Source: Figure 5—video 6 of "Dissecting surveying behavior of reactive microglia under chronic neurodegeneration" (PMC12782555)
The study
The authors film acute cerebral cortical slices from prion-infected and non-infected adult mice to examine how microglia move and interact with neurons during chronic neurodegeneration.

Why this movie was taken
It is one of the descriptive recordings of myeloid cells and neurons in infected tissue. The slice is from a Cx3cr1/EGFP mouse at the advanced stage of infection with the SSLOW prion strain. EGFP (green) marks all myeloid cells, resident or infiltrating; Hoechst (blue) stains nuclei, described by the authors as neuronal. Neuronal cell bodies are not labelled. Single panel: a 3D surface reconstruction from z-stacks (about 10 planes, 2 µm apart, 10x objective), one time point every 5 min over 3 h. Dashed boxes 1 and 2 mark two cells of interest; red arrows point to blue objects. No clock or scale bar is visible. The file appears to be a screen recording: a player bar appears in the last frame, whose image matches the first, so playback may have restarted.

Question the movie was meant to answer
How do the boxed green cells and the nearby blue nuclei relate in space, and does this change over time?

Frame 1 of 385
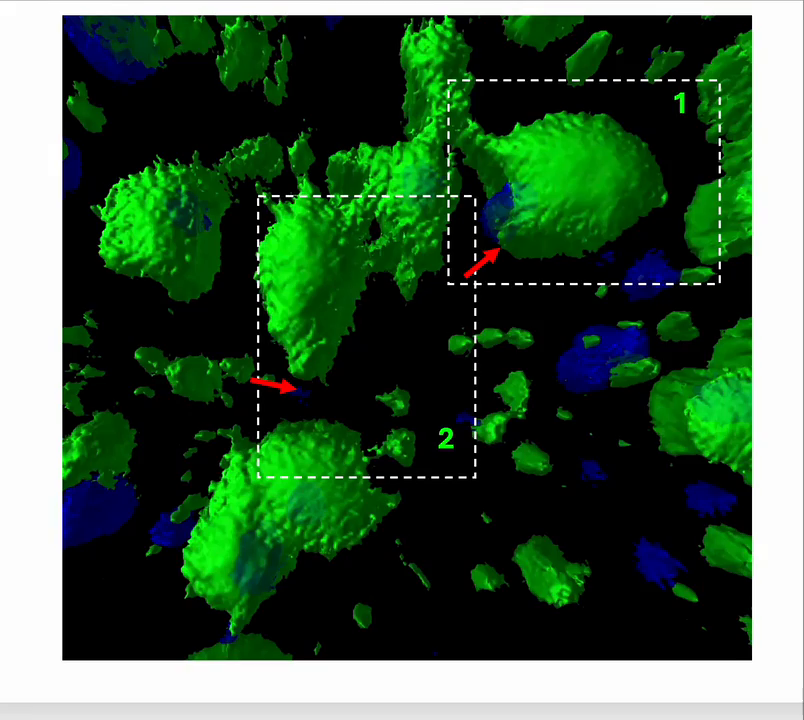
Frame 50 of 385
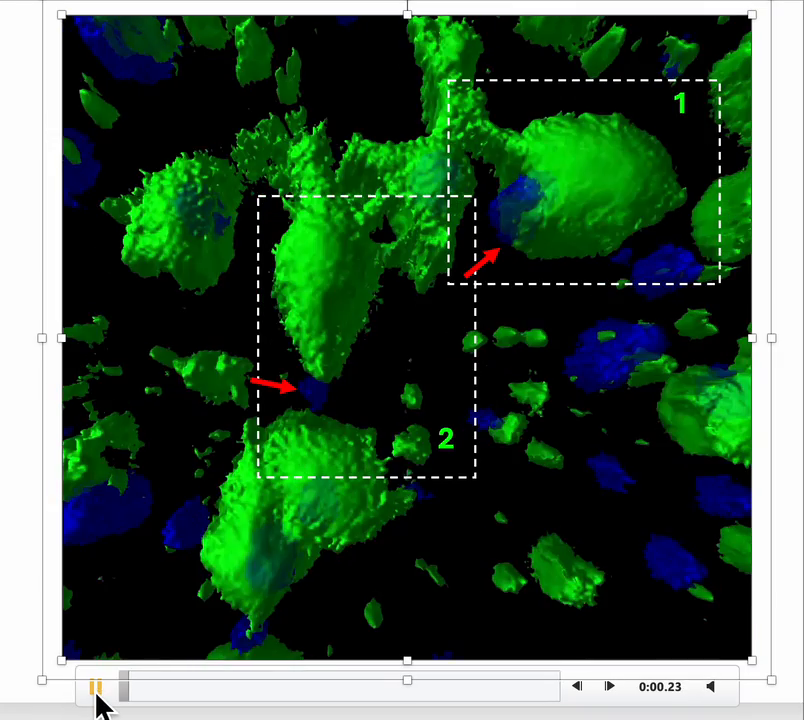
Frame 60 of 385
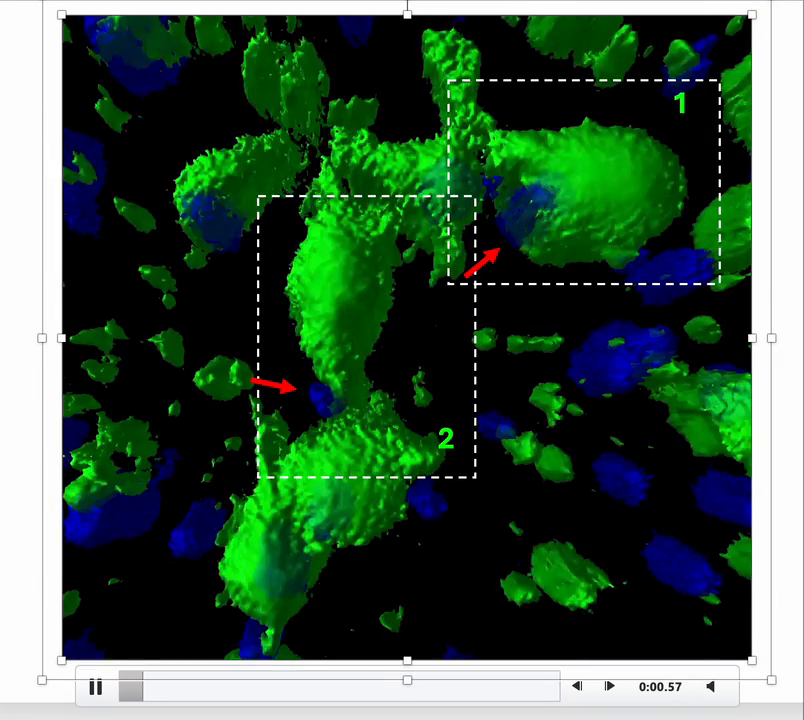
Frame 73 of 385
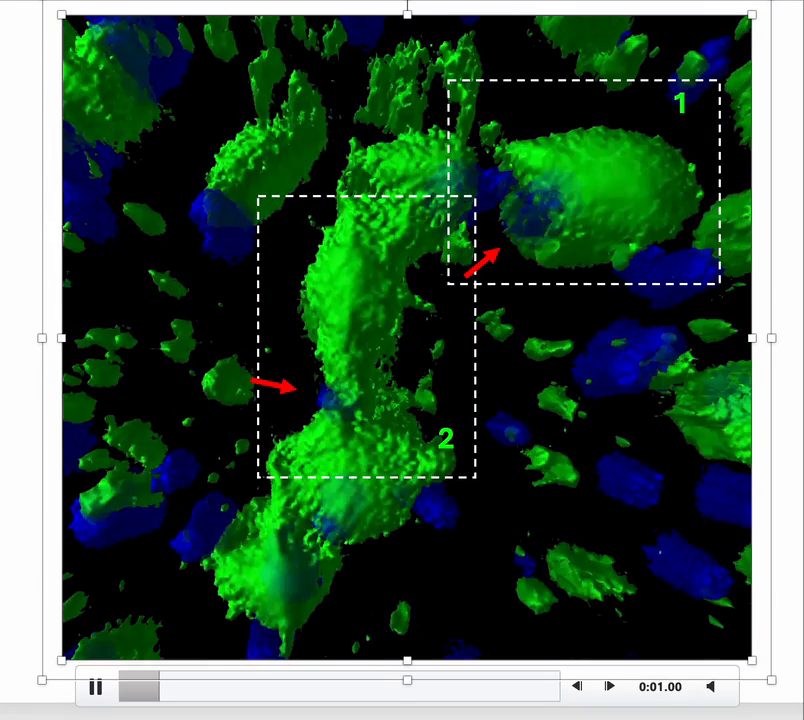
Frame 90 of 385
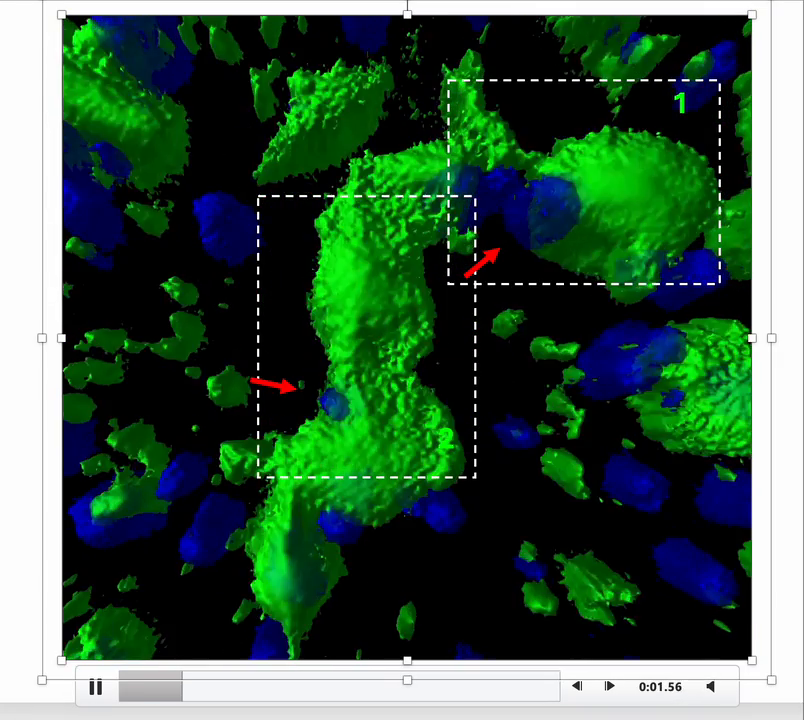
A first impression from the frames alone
Several bulky myeloid bodies show no Hoechst nucleus of their own. Hoechst shows through the EGFP surface in the dome, so covered nuclei can be seen. Yet the body of cell 1, the shaft of cell 2, and the displaced left-hand and spindle-shaped cells lack an obvious internal nucleus. The nuclei first seen in the latter two appear to stay behind. Inference: myeloid nuclei may be dim, for example through dye efflux (Hoechst is a known ABCG2 substrate) or smaller, less detectable nuclei; the nuclear surfaces may have been filtered for neuron-like objects; or some 'cells' may be large lobes of a cell whose nucleus lies elsewhere. Each changes how nuclear overlap should be read.

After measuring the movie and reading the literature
Many microglial bodies lack visible nuclear dye
Many green immune cells in these brain-slice movies show no stained nucleus at first, and in the one healthy slice that was timed most of them turned blue later than most neighbouring nuclei, so blue that appears inside a green cell need not be a neuron.

Three tests that the idea needs could not be run: raw planes of this movie, a lag measurement in infected cells, and an efflux inhibitor or genetic nuclear label. Figs 4 and 7 and the supplements also remained unopened. What follows is limited accordingly.

A bulky green body must own a nucleus. Of four named bodies, only the shaft of cell 2 lacks nucleus-sized blue in all frames viewed; it is continuous with a dome that has blue, so it may be a lobe. Cell 1 gains a dim blue tail late. The left cell departs from blue that stays put, and the spindle loses overlap only when it shifts. The observation is partly confirmed, by eye.

The nuclear channel is not steady. Bare blue surface grows from 3% to 25% of the field while green is constant, so an absent surface does not mean an absent nucleus.

The effect is not only rendering. In infected 2D movies 11 of 14 somata start blue-poor, though other nuclei there are often dim too. In the healthy slice, tracked somata above a fixed blue level number 0 of 17 at the start, 8 at 3 h and 15 at 6 h; other nuclei go from about 21 to 83 to 98 of 98. For objects reaching similar final brightness (13 somata, 95 nuclei) median half-rise is 3.7 against 2.2 h, and 10 of 10 testable somata lag their local nuclei.

Evidence against is real. Four of 17 somata never become bright, about 17 of 95 nuclei are just as late, another tracking found 3 of 12 somata early, and a different measure found some blue at the start. Early soma windows may be off-centre, blue shows unexplained steps, and depth was not matched. After 2 h, however, green rises 7% while blue rises 4.5-fold.

The best account is ordinary: these cells have nuclei that label weakly or late. It favours the first reader's dim-nucleus idea over neuron filtering, which Methods do not describe. Fixed SSLOW tissue shows DAPI nuclei in IBA1+ cells. Cause, including efflux, is untested.

In the parts read the paper calls these nuclei neuronal and does not discuss the matter. By inference, blue growing inside a green cell, such as the second dim patch in cell 2, might be the cell's own nucleus; ownership cannot be told. This does not refute envelopment, which fixed NeuN staining and the ring in Fig 5-video 5 support.

The nearest opened paper reports slow, cell-type-dependent Hoechst loading in live cortex. What is left as new is the microglial case, timed in one slice.

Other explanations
1. Rendering (opacity, threshold) hides nuclei. For: only thresholded surfaces drawn. Against as sole cause: 2D movies also show blue-poor somata. Contributes about 80%, sole about 10%.
2. Nuclear surfaces filtered for neuron-like objects. Methods describe none, and unsegmented movies show it too. About 3%, though undocumented filtering cannot be excluded.
3. Bodies are lobes with the nucleus elsewhere. For: the shaft of cell 2 is continuous with a dome containing blue. Against: compact isolated somata in 2D. About 35% for the shaft, <10% for the rest.
4. Depth or dye diffusion. For: nuclei range 0-4.2 h; 17 of 95 are as late as somata. Against: 10 of 10 somata lag nuclei within 60 px in-plane. Depth was not matched. About 20%.
5. Overlap by other, late-staining nuclei in projection. For: crowded field at 6 h. Against: compact blue in most somata crops. About 12%.
6. Membrane damage or decline in the slice. For: somata brighten after 3 h and fine processes thin by 6 h. Not tested. About 20%, may combine with 4 or efflux failure.
7. Bleed-through, compression or tracking error. For: soma green rises 31% overall and blue has unexplained steps. Against: from 2 to 6 h green rises 7% while blue rises 4.5-fold. About 5%.

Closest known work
Nearest opened: PMC5501159 (selected passages). Ten-minute topical Hoechst 33342 in live mouse cortex labels cells within 2-3 h, brighter in astrocytes than neurons. Same: slow labelling after brief loading, cell-type differences, and non-neuronal nuclei label too. Left as new: microglia being blue-poor and, in one healthy slice, later than neighbours.
PMC12782555 (source, opened in part): displays it, no report found.
PMC11601909 (opened, selected passages): microglial and neuronal nuclei both identified in fixed prion brain; no live dye kinetics.
Not opened, abstract openings only: PMC2001896 (tumour cells outstain host cells about 8-fold with Hoechst), PMC3651327 (microglial P-gp and other efflux transporters), PMC5113006 (ABCG2 and single-cell Hoechst kinetics).
Nine keyword searches of titles and abstracts found no report of delayed Hoechst labelling of microglia in live slices; this is not exhaustive.

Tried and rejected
Three tracking versions of the control. A check: 12 somata, half-time 3.4 against 0.8 h (113 nuclei), but 3 somata were early, windows differed, nuclear links jumped and somatic blue overtook nuclear blue at 5 h (219 against 138). A check: 8 of 10 somata ended >100, 4.0 against 2.2 h, 7 of 7 paired, one soma at 2.2 h, start/final ratio nearly equal (0.17 against 0.20). A check (stabilised, equal window) is reported. All three agree in direction, not in size. A check for field jumps found none, so the blue steps stay unexplained. Segmentation of infected movies yields 2-8 unmatched cells per frame and noisy nuclear peaks; it supports presence of blue-poor somata, not a lag. Disease specificity rejected: present in the healthy slice.

